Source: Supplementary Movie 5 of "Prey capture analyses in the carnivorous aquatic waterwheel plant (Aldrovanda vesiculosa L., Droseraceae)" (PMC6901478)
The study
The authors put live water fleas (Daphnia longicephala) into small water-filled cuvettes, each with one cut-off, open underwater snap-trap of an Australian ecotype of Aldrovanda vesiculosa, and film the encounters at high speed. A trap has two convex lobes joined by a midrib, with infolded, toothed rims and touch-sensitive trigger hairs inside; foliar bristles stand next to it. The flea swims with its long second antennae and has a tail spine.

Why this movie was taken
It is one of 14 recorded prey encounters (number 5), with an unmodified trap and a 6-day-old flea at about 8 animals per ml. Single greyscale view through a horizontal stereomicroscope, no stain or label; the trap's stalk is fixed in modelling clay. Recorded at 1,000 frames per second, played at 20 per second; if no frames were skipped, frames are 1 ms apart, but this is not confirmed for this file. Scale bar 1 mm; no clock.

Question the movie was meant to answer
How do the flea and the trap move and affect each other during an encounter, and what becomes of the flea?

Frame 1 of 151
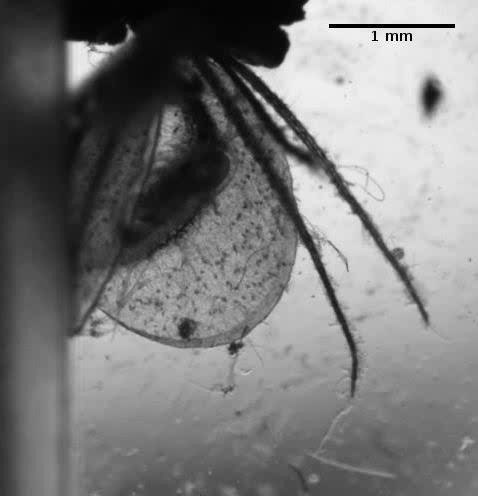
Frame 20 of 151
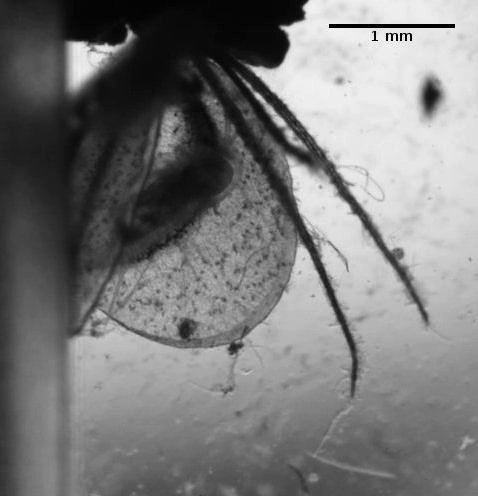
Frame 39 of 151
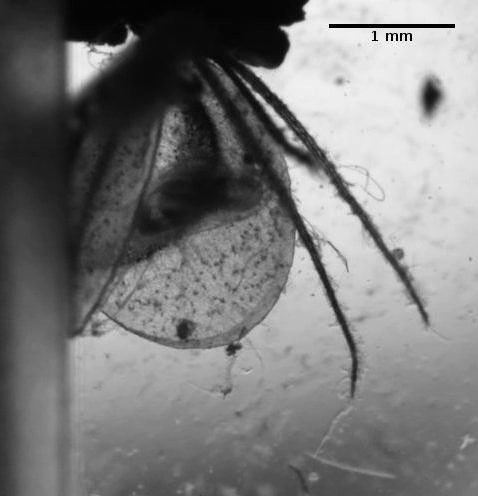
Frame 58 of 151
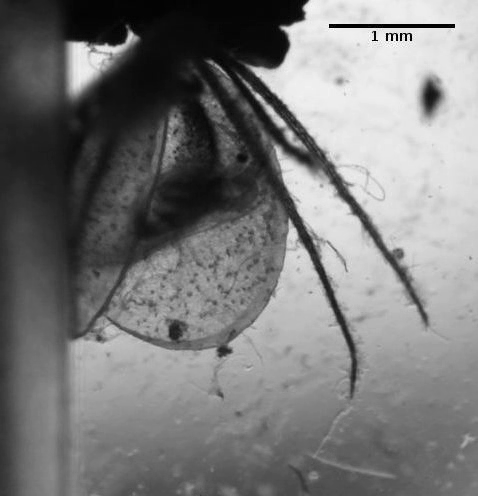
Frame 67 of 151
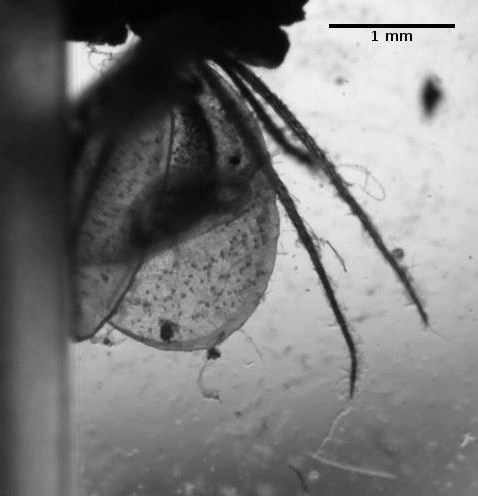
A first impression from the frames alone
Closure seems to start in two steps: a tiny creep during the flea's sweep, then acceleration as antennal bristles cross the trap. Seen: the flea begins to turn at about frame 14. Both lobes creep inward by about 0.02 mm each from about frame 30, during the flea's fastest turn. They accelerate together from about frame 45, as fine parallel lines, probably antennal bristles, cross the space beside the other lobe (about frames 44-52). Known: touch-evoked action potentials precede motor-cell turgor loss. Inference: the creep could be the first midrib bending with a very short delay, the late phase of a response to an unseen touch, or passive suction by stirred water. The acceleration could be the true onset or simply the same bend gathering pace. A real two-step onset would bear on whether one stimulus or several set closing speed. No hair contact is visible.

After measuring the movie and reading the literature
Waterwheel trap creeps, slows, then snaps faster
In one film of a waterwheel plant catching a water flea, both trap lobes creep inward by about 0.02 mm while the flea is still stroking, slow for about four frames as the flea stops, and then speed up into the main closure; what causes this is untested, and one closing movement disturbed by the prey is only the likeliest reading.

First, what was not tested. No movie shows a trap that cannot be excited, a single hair touched without prey, or an electrical record, so the cause of the two-step start is inferred. The shape itself appears in 2 of 6 events that I measured.

Seen in PCA 5: during the flea's last stroke the trap is already moving. After removing an image shake of up to 0.6 pixel, the exposed lobe leaves its noise at frame 26 and has moved 4 um by frame 30 and 21 um by frame 42. The other lobe's rim moves the opposite way. Lobe speed rises to 2.1 um per frame at frames 37-41, falls to 1.3 at 41-45, and reaches 4.2 by 49-53. Two components, with onsets near frames 22 and 46, fit better than single curves. The dip is about 0.13 pixel, so video compression may exaggerate it.

For one closing movement disturbed by prey (about 50%): creep and main closure share nearly the same pattern (r = 0.997), and the lobe keeps closing after the flea is almost still at frame 41. PCA 6 also slows shortly after its onset, with the flea between the lobes. The paper says clamped prey slowed PCA 5, and its 45 ms closure counted back from the end of motion includes the creep.

Against it: the first bump ends just as the flea stops. In PCA 3 and PCA 14 closure follows peak flea motion by about 35 frames, which would suit a true start near frame 45 here. Strokes do move lobes passively: up to 3.4 um and reversing in PCA 14, but with the flea leaving the trap; about 6-12 um peak to trough in PCA 3, with poor references. PCA 3 and PCA 8 start in one step, and PCA 7, also clamped, shows no clear bump. Passive creep followed by a true start near frame 45 thus keeps about 32%.

Bristles as a second trigger are not supported. Change in the gap beside the other lobe peaks at frames 33-40 and has fallen by 44; lines at 46-50 come with the acceleration, and spikes in these traps last about 39 ms. No hair contact is visible.

Figs 2 and 4 and the supplement do not show lobe motion against time. Left as new is only the shape of the first frames of one natural-prey closure, with one partial repeat. Two-camera films of empty, single-hair-triggered traps, with and without a dummy flea, would decide.

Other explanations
1. Passive creep, true onset near f45 (about 32%). For: the creep overlaps the stroke; in PCA 3 and PCA 14 lobes close about 35 frames after peak flea motion (PCA 3 f20 to f59; PCA 14 about f93 to about f127). Against: passive shifts in PCA 14 are 3.4 um or less and reverse (3 accepted patches, references agree to 0.27 px), but there the flea is leaving the trap, so this is a weak control. PCA 3 patches swing by about 6-12 um peak to trough, half of the 21 um here, and its two references disagree by up to 4.2 px, so its size is unreliable. Only the lack of reversal here, and motion after the flea stops, then speak against this rival.

2. Two excitations (about 8%). For: the two-component fit. Against: no contact seen; gap activity peaks before f41; lines at f46-50 coincide with or follow the acceleration; Aldrovanda spikes last about 39 ms. A touch during f30-40 speeding the trap at f46 is not excluded.

3. Compression or frame timing for the f40-45 dip (about 10%). For: the residual is about 0.13 px; flea and lobe speeds both dip near f36. Against: static references are smooth there, and many patches agree. I did not test a re-encoded synthetic movement.

4. Whole-trap shift or shake: not the creep, since shake was subtracted and lobes move oppositely. A tiny rotation about a vertical axis is not excluded.

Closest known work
Nearest, opened: PMC6901478 (source). Same: the same event, its slow closure and clamping that slows the lobes. Left as new: only the shape of the first 20-25 frames (creep, brief slowing, acceleration).

PMC4902084 (opened at keyword passages): adult Venus flytraps close slow-fast-slow, a slow hydraulic start and then snap-buckling; Aldrovanda described as one kinematic element, the midrib. Same: slow start before fast motion. Differs: another species and mechanism; no brief slowing, no prey.

PMC4846995 (opened at keyword passages): spikes in Aldrovanda traps last about 39 ms on average; no closure kinematics.

PMC7351144 (search result only, not opened): one touch can close a Venus flytrap.

The main Aldrovanda snapping-mechanics paper (ref. 11 of the source) did not come up in the searches and was not read, so absence of onset curves from print is not established.

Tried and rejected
Uncorrected tracks carried the 0.6 px image shake. Body-axis angle from thresholding did not follow the flea's turn (about -47 degrees), so I used the eye. Automatic points in other movies included fleas and background; the apparent 19 um drift in PCA 14 disappeared with hand-placed points. A check returned nothing. References in a check disagreed by 10.7 px (PCA 6) and 4.2 px (PCA 3): PCA 6 was rechecked raw, PCA 3 was not. Its single-step onset (161 um in about 11 frames) does not depend on that; its passive-shift size does. PCA 8 tracks had no reference correction; lobe patches stay within about 0.3 px before onset, some background ones drift. BICs are descriptive.

